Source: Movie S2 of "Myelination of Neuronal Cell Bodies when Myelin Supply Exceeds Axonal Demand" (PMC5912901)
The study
Oligodendrocytes make myelin sheaths on some axons in the CNS. The authors change the balance between target axons and oligodendrocytes or their myelin output, in zebrafish and mice, and test where myelin is placed.

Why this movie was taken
It follows oligodendrocyte-lineage cells live during sheath formation in the spinal cord of a kif1bp mutant zebrafish, in which reticulospinal axons, the first to be myelinated, do not grow fully along the ventral cord, so there are fewer target axons. The fish carries Tg(olig2:EGFP) (green) and Tg(sox10:mRFP) (magenta; membrane-targeted red protein in oligodendrocyte-lineage cells). Bottom panel: both channels merged. Top panel: apparently the mRFP channel alone in grey. Side view, anterior left, dorsal up; confocal z stacks shown as maximum projections, registered over time. The printed clock runs from 0 to 882 min. Exact age and scale are not given. Blue and magenta arrowheads were added by the authors.

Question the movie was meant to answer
As these cells differentiate with fewer target axons available, which structures does their membrane associate with, and when?

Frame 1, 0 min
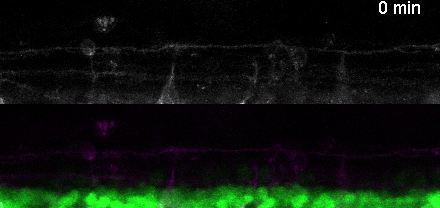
The oligodendrocyte lineage in this spinal cord is at or near the start of myelination, with no clear sheaths yet. Oligodendrocyte precursors arise from the ventral pMN domain, which also makes motor neurons. They migrate dorsally and ventrally, probe with fine processes, then differentiate and wrap chosen axon stretches within hours. olig2:EGFP marks the domain and its progeny; sox10:mRFP outlines lineage membrane, so it can show both exploratory processes and sheaths.

In other zebrafish work, large reticulospinal axons in the ventral cord are wrapped first. Here the kif1bp mutation leaves those axons short, so the test is whether oligodendrocytes make less membrane, compete for the remaining axons, or settle on other surfaces.

EGFP is intense in the packed ventral cells, while only a few dim EGFP cells lie just dorsal to them, possibly early migrants or weakly labelled neurons. mRFP is weak: a thin, continuous line runs along the dorsal cord, probably an axon tract or membrane lying on it, and slender processes rise vertically toward it. Faint mRFP also rings several rounded profiles. These could be cells expressing the reporter themselves, since sox10 transgenes can label neural crest derivatives and some neurons, so the rings alone do not show wrapping.

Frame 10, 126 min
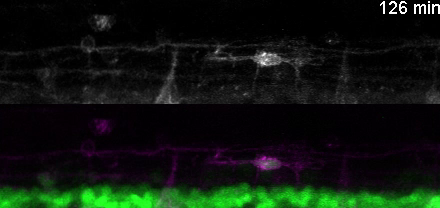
An oligodendrocyte precursor has left the ventral pMN domain and moved into the dorsal cord, where it now explores along the tracts. It carries both EGFP and mRFP, which fits a pMN-derived lineage cell. One of the thin vertical processes in the earlier note was probably its leading process.

The process led the way: by 28 min it had branched beside the dorsal tract while the soma was still ventral. The soma then climbed slowly, trailing a process, and covered most of the remaining distance between 84 and 112 min. This resembles the process-guided migration known from other precursors, in which adhesion ahead and actomyosin contraction probably pull the nucleus forward.

On arrival the soma rounded briefly without visibly dividing, then stretched along the cord by 126 min. It extended longitudinal processes both ways, plus thin ventral ones. The longitudinal processes probably sample axons, but none yet forms a clear sheath, so target choice remains open.

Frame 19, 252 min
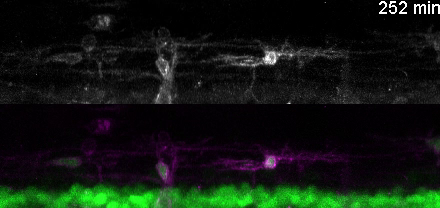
The dorsally placed precursor has stopped migrating and is reorganising its membrane, probably as it begins to differentiate. Its soma holds position while fine processes extend and retract until about 210 min. By 224 min the soma is more compact and its anterior process is brighter. By 252 min, several parallel strands run along the cord anteriorly, with a bushier array posteriorly. This alignment suggests axon contact is being stabilised, but none of the strands is clearly a sheath.

More lineage cells are arriving. A double-labelled anterior cell, just emerging from the pMN border at 126 min, moved dorsally and had elongated along the cord by 210 min. The dim EGFP cells seen at the start stayed in place, so they are more likely weakly labelled neurons than migrants. Another double-labelled cell entered at the posterior edge of the field by 196 min. Between 224 and 252 min a double-labelled soma appeared partway up the anterior vertical process, while a rounded profile remained at its base; climbing or a division are both possible.

At the top of that process, an mRFP ring without obvious EGFP was already present before this soma arrived. That favours a cell making its own reporter, perhaps a neuron, over a wrap.

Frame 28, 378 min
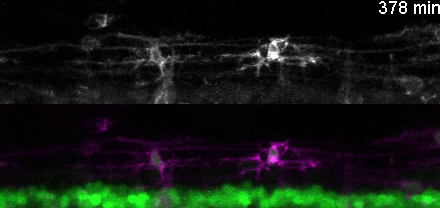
The dorsally placed cell is still sampling its surroundings, with some branches thickening but no unambiguous sheath. Its processes keep remodelling: a long ventral process reached toward the pMN domain at 336 min and had shortened by 364 min. By 378 min its mRFP is brighter, with stout branches near the soma and a small arc enclosing an unlabelled gap. More membrane is probably being produced as it differentiates. The arc could follow a neighbouring cell body or simply be crossing branches, and similar arcs seen earlier did not last.

The anterior double-labelled cell paused until about 308 min, then climbed by 336 min and now branches along the cord, which favours ascent for this cell. The mRFP ring above it is no longer distinct, arguing against a stable wrap there.

The elongated EGFP cell migrated anteriorly out of view, so its elongation reflected migration, not settling. Posteriorly, a weakly double-labelled cell now sits at the pMN border, probably another recruit.

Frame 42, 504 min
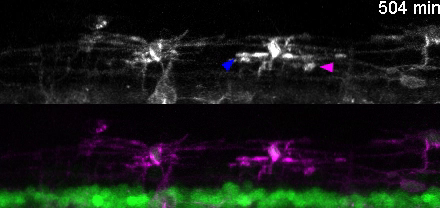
The dorsally placed cell has switched from sampling to building sheaths, making it an early myelinating oligodendrocyte. At 406 min it still sent fine ventral processes toward the pMN domain. By 448 min its anterior branches had become a dense membrane mesh, and by 476 min straight, thick mRFP segments lay along the cord on both sides of the soma. These are probably nascent sheaths, formed as axon contacts are stabilised and membrane is delivered to them, while the longest ventral processes have withdrawn.

Not all its membrane is tubular. One thin posterior branch bent ventrally at 448–462 min, and by 476 min a small rounded patch had spread where its tip had been, just below the posterior segments. The authors' arrowheads mark this patch and a second, anterior one by 490 min. The posterior patch is more compact by 504 min. An exploratory process flattening into a sheet over a neuronal cell body would look like this. Bunched sheath ends would look similar, and neither patch yet makes a clear ring.

The anterior cell lags, brighter but still finely branched. The posterior recruit has left the pMN border, led by an anterior process.

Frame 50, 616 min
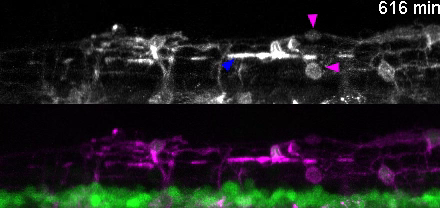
The dorsally placed oligodendrocyte is now ensheathing axons and, probably, neuronal cell bodies at the same time. Its anterior membrane filled in from a patchy array to a continuous straight segment by 518 min, so the anterior patch resolved into sheath. That sheath lengthened by about a sixth to 616 min, as expected of a stabilised, growing one. A stubby ventral branch was withdrawn by 546 min, so unsuccessful contacts are being pruned.

The posterior patch instead expanded, roughly doubling in area between 532 and 560 min. It was brightest on its dorsal side, and mRFP covered a soma-sized round profile by 574 min; it persists at 616 min. Spread from a spot first reached by a process favours membrane enclosing a cell body over that cell switching on its own mRFP. A second site is developing dorsally: a faint thin process ended in a small patch there from 518–532 min, which swelled to an oval by 588 min and a rounded profile by 616 min, possibly a second wrap.

The anterior cell follows, with short straight segments from 574 min, probably nascent sheaths. The posterior recruit has moved dorsally and is branching, while new mRFP-positive cells at the pMN border send processes upward. Sheath formation and recruitment thus overlap.

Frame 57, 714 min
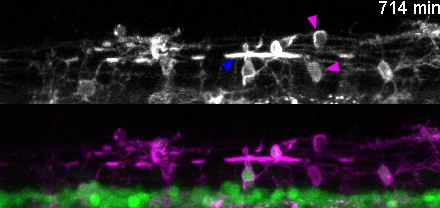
The dorsally placed oligodendrocyte probably now encloses a second cell body while its axonal sheath consolidates. The dorsal profile was faint but enlarging through 644 min. mRFP then strengthened along its anterior edge at 658 min and outlined much of a dark centre by 700–714 min. A thin process joins that anterior side to the oligodendrocyte's stout dorsal branch. A connected, one-sided start favours membrane spreading over a neuronal soma, though the profile's own reporter is not excluded. The ventral profile persists, but its bright dorsal edge has evened out by 700–714 min. A thin membrane shell projected face-on could look like this, so even labelling alone does not argue against a wrap.

Its main sheath has become smooth and continuous and is slightly longer, while a short segment just posterior has faded, probably refinement of a weaker contact. The anterior cell now bears more distinct, short straight segments, consistent with several young sheaths.

Recruitment continues: a double-labelled soma left the pMN border between 658 and 686 min, stopped below the main sheath and sent processes dorsally past it by 700 min. Membrane is therefore probably reaching cell bodies even as new lineage cells add to the competition for axons.

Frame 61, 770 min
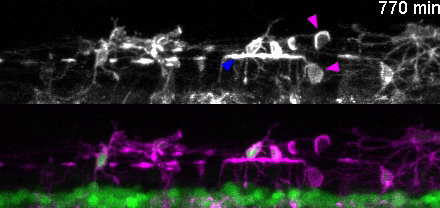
The oligodendrocyte's membrane is now probably wrapping the dorsal cell body more fully, while its main axonal sheath holds its length. From 728 min mRFP thickened along that profile's anterior and dorsal edges, and by 770 min it forms a bright, incomplete cap around a dark centre. A rim that grows unevenly fits membrane advancing over a neuronal soma better than reporter made within it. The stout dorsal branch between this profile and the oligodendrocyte soma changed into a small crescent by 728–742 min, which may be another partial wrap. The ventral profile remains evenly filled, but from 742 min a thin process clearly joins it to the posterior end of the main sheath. That connection favours a wrap made by this cell, without proving it.

The recruit below the main sheath had only paused, not settled: its soma crossed the sheath's level by 742 min, leaving a beaded trailing process. Fine ventral processes then appeared along the sheath, probably the newcomer's probes. Anteriorly, another double-labelled precursor extended a leading process, then climbed rapidly between 742 and 770 min to the young sheaths. Competition for axons is thus probably rising as somatic wrapping proceeds.

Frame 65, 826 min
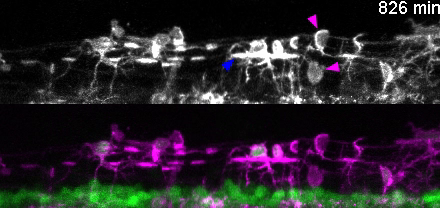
The oligodendrocyte's membrane is probably still spreading over the dorsal cell body, whose dark centre has gradually filled with mRFP since 784 min while its anterior and dorsal edges stay brightest. That gradient fits a sheet advancing from one side over a neuronal soma, although the cell's own reporter is not excluded. The ventral profile stays evenly filled and rimless, with its thin link to the sheath end still visible to 812 min. The main sheath persists, with its anterior tip slightly withdrawn.

The newcomer beside it has stopped climbing: its soma rounded by 798 min, sent up short-lived dorsal branches, then lost them as stout ventral branches grew past the sheath by 826 min. It is probably redirecting its search. Posterior to the wrapped cell, a branch seen from 784 min became a crescent with processes meeting a short sheath; its parent cell is unclear.

The anterior precursor reached the young sheaths by 798 min, trailing a ventral process. Just posterior to the anterior oligodendrocyte, a bright process tip still present at 770 min gave way by 784 min to a rounded, EGFP-negative profile with a bright posterior rim. This is possibly another somatic wrap, suggesting the behaviour is not confined to one cell.

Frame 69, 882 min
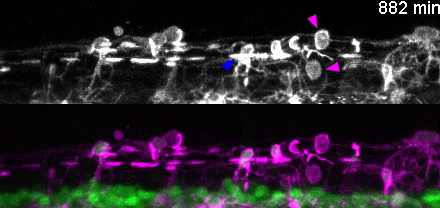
The oligodendrocyte-lineage membrane has probably closed around the dorsal cell body. The mRFP cap still gapped posteriorly at 826 min, but by 854–868 min it formed a ring, which is complete around a mottled interior at 882 min. Gradual closure over more than three hours from a one-sided rim favours a sheet wrapping a neuronal soma. The neighbouring crescent has thickened but stays open. The ventral profile remains evenly labelled, still consistent with a thin wrap. Beside the anterior oligodendrocyte, the rimmed profile has enlarged, so a second cell is probably wrapping a soma too.

The main sheath persists, though its posterior end has shortened by about a tenth of its length. The newcomer slid anteriorly along it after 854 min, back over its long-lived beaded ventral process, while its posterior stout branch was lost, so it is still searching. Posteriorly, a double-labelled soma was clear by the short sheath at 854 min and had faded by 882 min, leaving compact mRFP behind; it may have been passing through.

Straight sheath segments and the first somatic patch appeared together at about 476 min, and further cell bodies were enclosed later. This is consistent with surplus membrane being mistargeted when axons are scarce, but without a wild-type comparison this movie cannot prove that cause.

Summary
Oligodendrocyte precursors leave the ventral pMN domain, probe the cord with fine processes, then convert stabilised contacts into sheaths. At 0 min, lineage membrane was sparse, with no clear sheaths. One double-labelled cell climbed dorsally by about 112 min, stopped, and by 252 min was sampling along the tracts with parallel strands. It remodelled until about 448 min, then laid down straight mRFP segments by 476 min, probably nascent axonal sheaths. Its main sheath was continuous by 518 min, lengthened until about 770 min, and was about a quarter shorter by 882 min. The anterior cell followed with short segments from 574 min.

The same cell's membrane probably also spread over neuronal cell bodies. A ventral patch appeared at 476 min where one of its processes had just ended, and covered a soma-sized profile by 574 min. A thin link later joined this profile to the main sheath. A dorsal patch on a thin process swelled from 588 min, gained a one-sided rim from 658 min, became a bright cap by 770 min, and was enclosed by 868–882 min. A third profile, beside the anterior cell, followed from 784 min. Meanwhile recruits kept arriving and searching, so migration, sampling and wrapping overlapped.

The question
With fewer target axons, lineage membrane associated with axon-like tracks and, probably, cell bodies within the same period. Straight segments and the first somatic patch were both present by 476 min, and further somatic wraps followed over the next hours. In other zebrafish work, oligodendrocytes lacking Neurofascin wrap cell bodies during the same critical period as axons, by turning an exploratory process into a sheet (PMC6912162). The sequence here looks similar.

The movie answers partly. It shows sequence and timing well for one cell, but axons and neurons are unlabelled, so both targets are inferred from shape. mRFP made by the profiles themselves is not fully excluded, although their growth from process contacts argues against it. In these mutants the ventral reticulospinal axons are depleted but the dorsal tract looks normal (PMC5055324). This field lies mostly dorsal to the pMN band, so a local axon shortage is not itself shown. Without a wild-type movie, it cannot show that axon shortage caused the somatic wrapping.

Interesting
1. Two somatic wraps, probably by one cell, ran at different speeds: the ventral profile was covered within about 100 min, whereas the dorsal one took over four hours from first swelling to a closed ring. The main axonal sheath became continuous within about 40 min of its first segments. Wrapping speed may depend on local adhesion, on surface area, or on how much membrane the cell still makes. Moderately sure of the timing, unsure of the cause. Test: label neurons and single oligodendrocytes, and compare closure rates with soma size and start time.

2. A late recruit crossed the main sheath, lost dorsal branches, sprouted ventral ones and then slid along it, back over a beaded ventral process that had stayed in place since about 742 min. Existing sheaths may redirect newcomers toward unoccupied targets, or the lasting process may anchor it. Speculative, from one cell. Test: ablate the sheath-bearing cell and track recruits.

3. The main sheath shortened between 770 and 882 min while the dorsal wrap was completed. Membrane might be reallocated between targets, though normal refinement or the newcomer's overlapping mRFP could mislead. Low confidence. Test: photoconvert sheath membrane in singly labelled cells, and compare sheath length with and without somatic wraps.

